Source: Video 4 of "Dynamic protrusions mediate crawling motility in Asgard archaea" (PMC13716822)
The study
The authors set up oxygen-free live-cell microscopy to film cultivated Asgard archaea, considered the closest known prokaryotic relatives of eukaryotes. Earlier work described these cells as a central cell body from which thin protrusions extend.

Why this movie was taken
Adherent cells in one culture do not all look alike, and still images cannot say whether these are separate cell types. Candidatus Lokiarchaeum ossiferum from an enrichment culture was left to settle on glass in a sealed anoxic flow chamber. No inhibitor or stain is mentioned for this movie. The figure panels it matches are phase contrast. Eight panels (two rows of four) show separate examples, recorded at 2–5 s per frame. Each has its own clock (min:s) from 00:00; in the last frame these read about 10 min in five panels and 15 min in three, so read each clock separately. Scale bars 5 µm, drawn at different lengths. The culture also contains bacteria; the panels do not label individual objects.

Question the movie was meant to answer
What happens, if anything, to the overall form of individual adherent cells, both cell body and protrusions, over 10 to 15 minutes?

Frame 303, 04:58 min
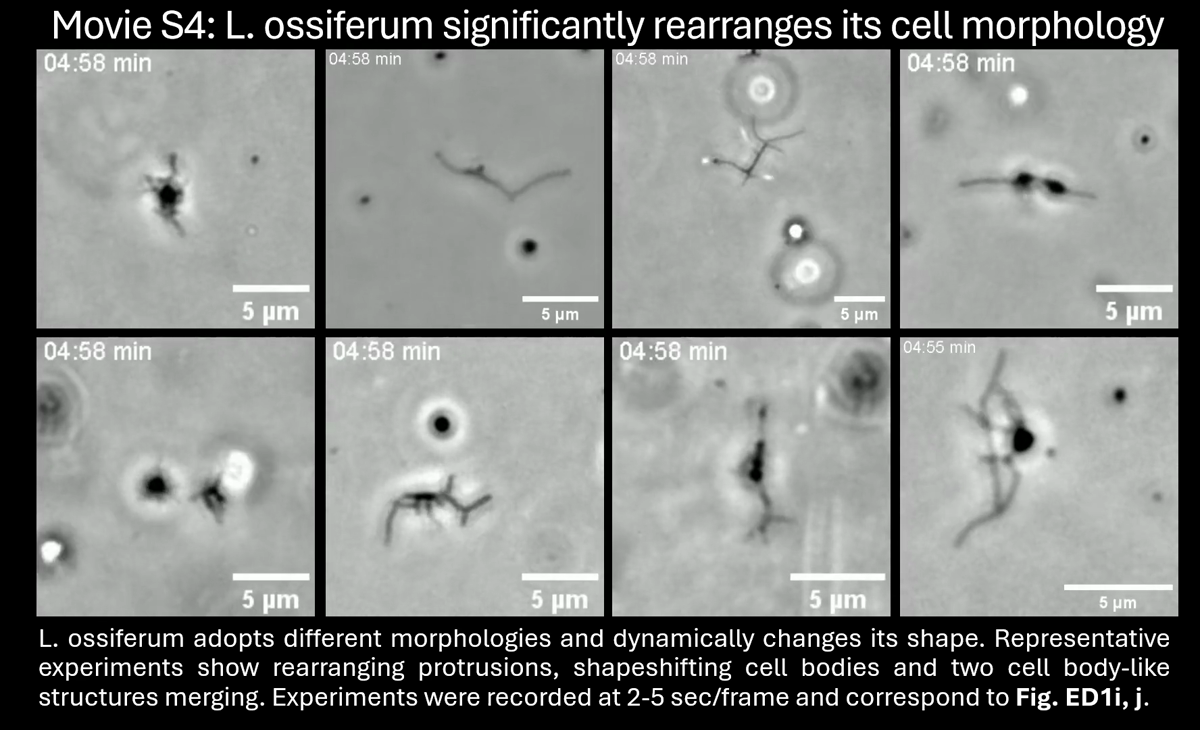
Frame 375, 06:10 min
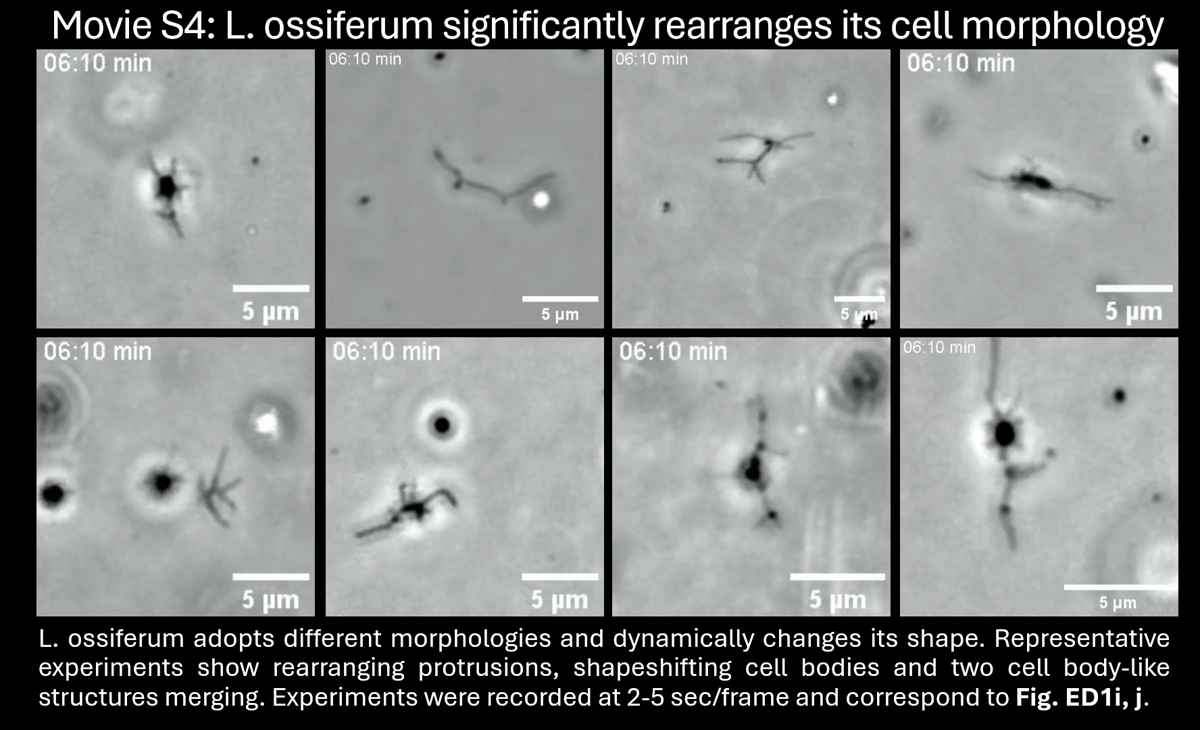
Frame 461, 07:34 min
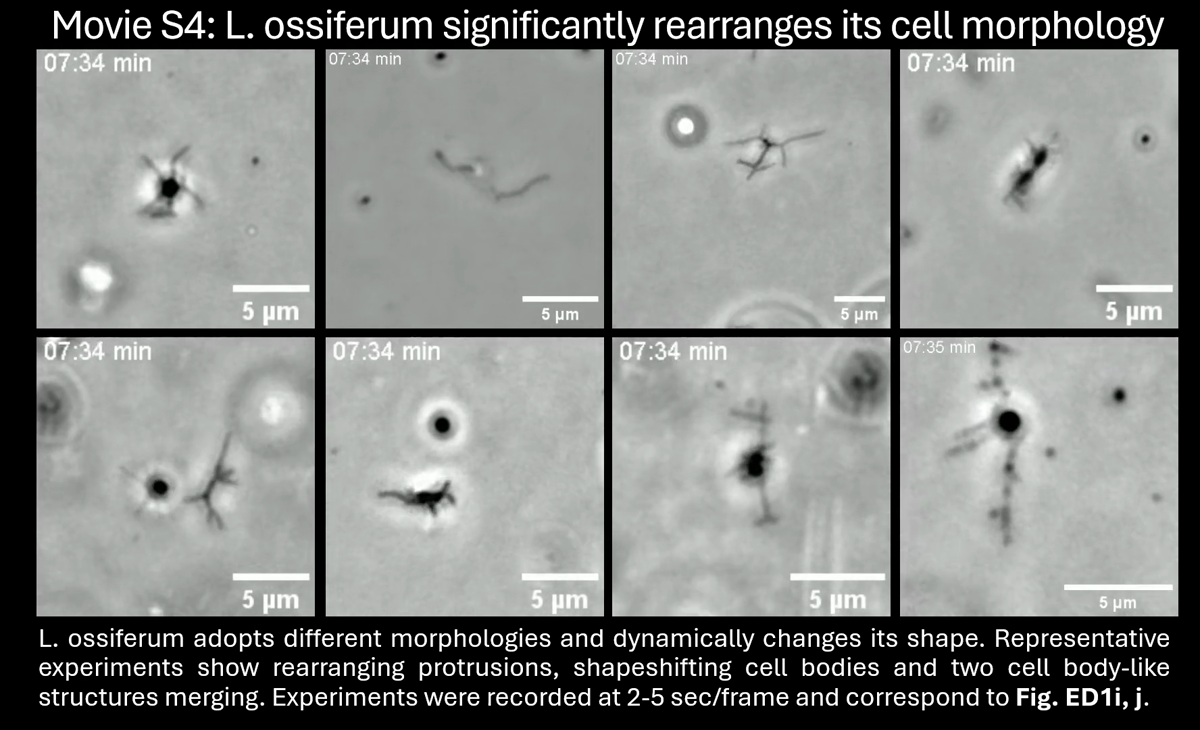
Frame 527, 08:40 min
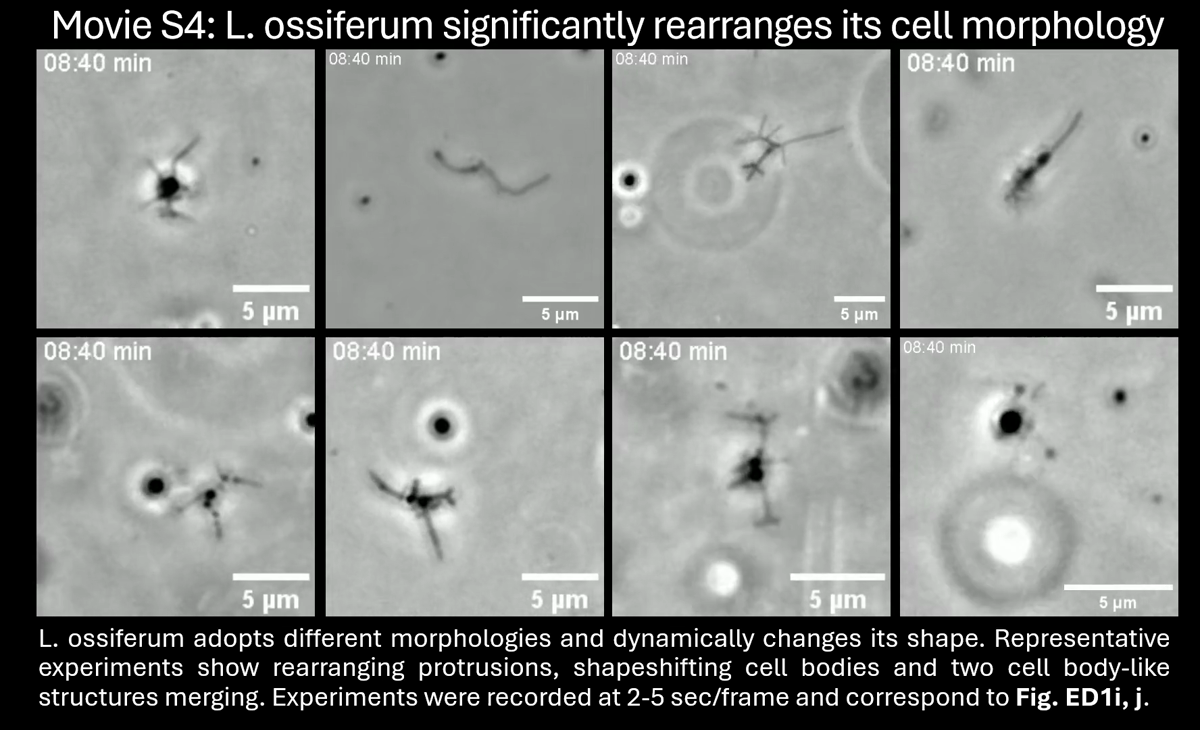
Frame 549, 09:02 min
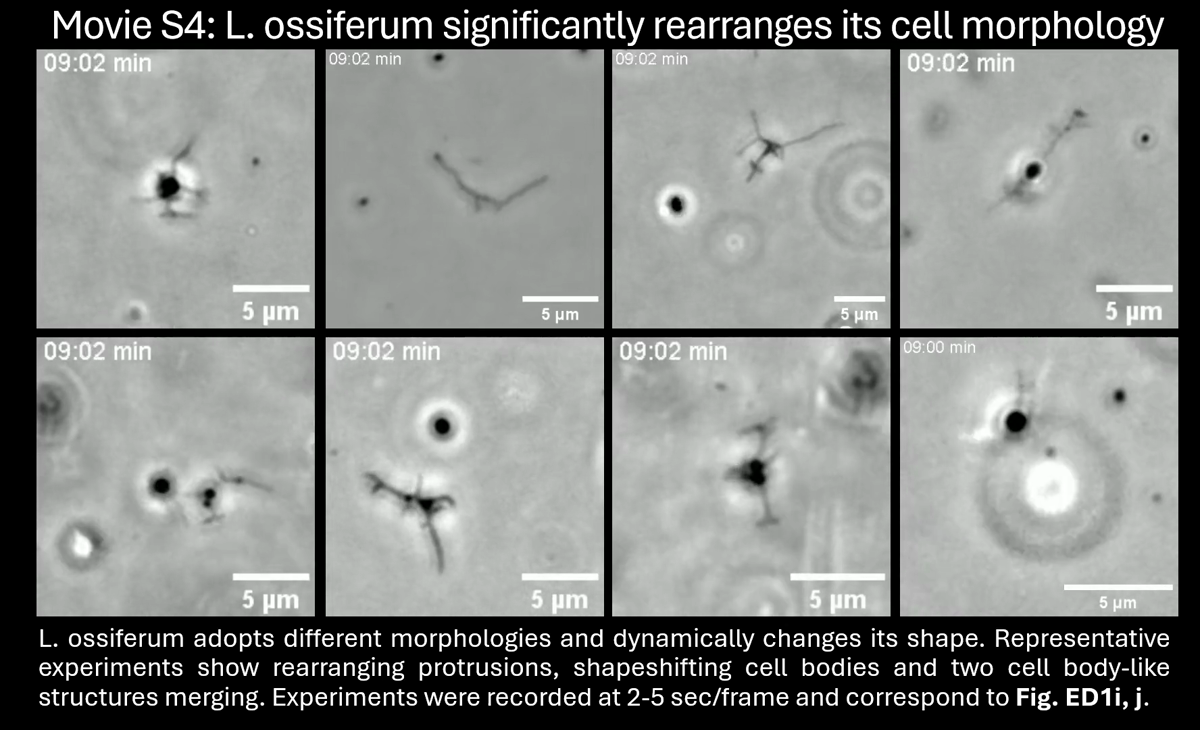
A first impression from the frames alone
Two nodes on one arm hold their place on the glass while the body moves away, alternating between bead and side stub. Seen: at 06:00-06:20 the lower arm carries two thickenings. Over the same interval the body moves over 1 µm up toward the long upper arm, yet the nodes stay almost fixed relative to the small dense reference object. At 06:50 and 07:15 short side stubs stand at about the same two places, and at 07:35-07:40 beads are there again. Inference: these may be discrete attachment or branch-organising sites that outlive the branches themselves, so the body would move relative to anchored arms. Alternatives are stubs seen end-on as dots, or the arm crossing debris on the glass. The notes treated beads and side branches as separate matters.

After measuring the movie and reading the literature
One archaeal arm held mid-shaft as body moved
In one crawling Asgard archaeon, a fork part-way along one arm stayed still on the glass while the cell body moved 2 µm away; this suggests, but does not prove, attachment along the arm, and dots on such arms may be side branches seen end-on.

What is missing comes first. No contact-sensitive image exists, no test here separates a point attachment from a wholly stuck arm, no chance comparison was made for branch restarts, and arms were picked by eye. The cause of the fixity is therefore inferred.

Lokiarchaeum ossiferum crawls with thin arms, and the paper says pulling cells adhere by the tips of leading protrusions. The first reader saw two thickenings on one arm that held their place while the body left, alternating between bead and stub.

One of the two holds. From frame 355 to 401 the body moved 2.07 µm and the tip 1.20 µm while the lower node stayed within 0.17 µm; over 2.4 min it stayed within 0.35 µm, with a weak opposite trend to the body (correlation -0.40). A glass particle was still to about 0.12 µm. The place was a fork or bend before any dot appeared, later a dot, a kink, a stub and the end of the retracting arm, with side arms right and then left. The glass there was empty once the arm left. The upper node moved about 0.5-0.7 µm toward the body, and late on it was one bead among several.

Four arms were examined for mid-arm holding. Two held by measurement, one fork slid about 1 µm and came back (panel 7), and one could not be fitted. The second that held is in Movie 3: a bend stayed for about 48 s while the body moved about 1.3 µm, wandered in the fits at 281-285, then was gone by 289 with the arm straight about 2 µm away. Release of an attachment under tension would explain this; it was not tested.

The dots look like side branches tilting end-on. On one Movie 3 arm a stub became a dark dot and a stub again at 279, 281 and 283, with apparent lengthening of 19-26 µm/min against 1.5 µm/min reported growth. Evidence against: the darkness-length correlation is not significant (p = 0.09), some short stubs lack a dot, and the panel 8 dot vanished without a longer stub.

The idea of sites that remember and restart branches is not shown: the Movie 3 bend carried no branch at its apex.

Shaft adhesions with a mobile distal end are known in fibroblast filopodia (PMC4167701). What is left is two archaeal arms held mid-shaft. No source figure could be opened. Interference reflection at 1-2 s would decide between a point contact and a stuck arm.

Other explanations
(1) Whole arm stuck, node only its visible landmark. For: the upper node also holds at first; stretches without landmarks cannot be tracked. Against (by eye): the distal part swings from left to straight down about the node at 345-355, and later side arms swing from it. Not decided; about 25%.
(2) Debris under the arm. Against: the spot is empty afterwards. About 3%.
(3) Drift or stabilisation. Against: the reference particle is still. About 2%.
(4) Branch-organising site with memory. For: successive stubs and side arms at the lower node (1 site). Against: one tilting branch could explain the early forms; the Movie 3 left bend has no branch at its apex, with branches elsewhere on that arm; no chance comparison was made. About 15%.
(5) Beading of the shaft. For: several beads at 447-467 before the arm is lost. Probably explains the late upper bead; not the lower node's earlier fixity.

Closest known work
Nearest: PMC4167701 (opened, passages): filopodia of fibroblasts have shaft adhesions lasting over 10 min while the non-adherent distal part bends and moves. Same: fixed point along a thin arm with a mobile distal end. Different: integrin marker there, none here; eukaryote.
PMC13716822 (source, passages): same cells; anchoring, branching, pulling and detachment reported; adhesion named at tips of leading protrusions.
PMC9834061 (opened, passages): L. ossiferum protrusions with branches, constrictions, blebs and bulbous parts in fixed or frozen cells; no time course or attachment.
PMC2639383 (opened, passages): Arp2/3 puncta in filopodia do not depend on local adhesion, a caution against reading dots as attachments.
PMC7617726, PMC9786993 (not opened; titles and openings only): swellings on retraction fibres.
Left as new: two archaeal arms held mid-shaft while the body moved, the cause untested.

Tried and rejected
Bend fitting in Movie 3 centre: unstable (x 74-155 px), so no support is claimed from it. Panel 7 fork: darkest-blob mean y ranged 96-113 px and drifted in x from 159 to 149, and the kymograph shows the fork moving about 1 µm and back; counts against fixed forks in general. Dot darkness versus stub length: Spearman 0.41, p = 0.09; window catches a neighbouring branch at 267-269. Panel 8 dot loss at 391-395 without stub lengthening. First particle tracking was unreliable and was replaced. FastAct stills: no judgement on actin at nodes. Branch-memory claim: a branch also appears mid-shaft away from the bend in Movie 3 centre. Position tests used the 2-5 s frames of the published compressed movie, not raw data.

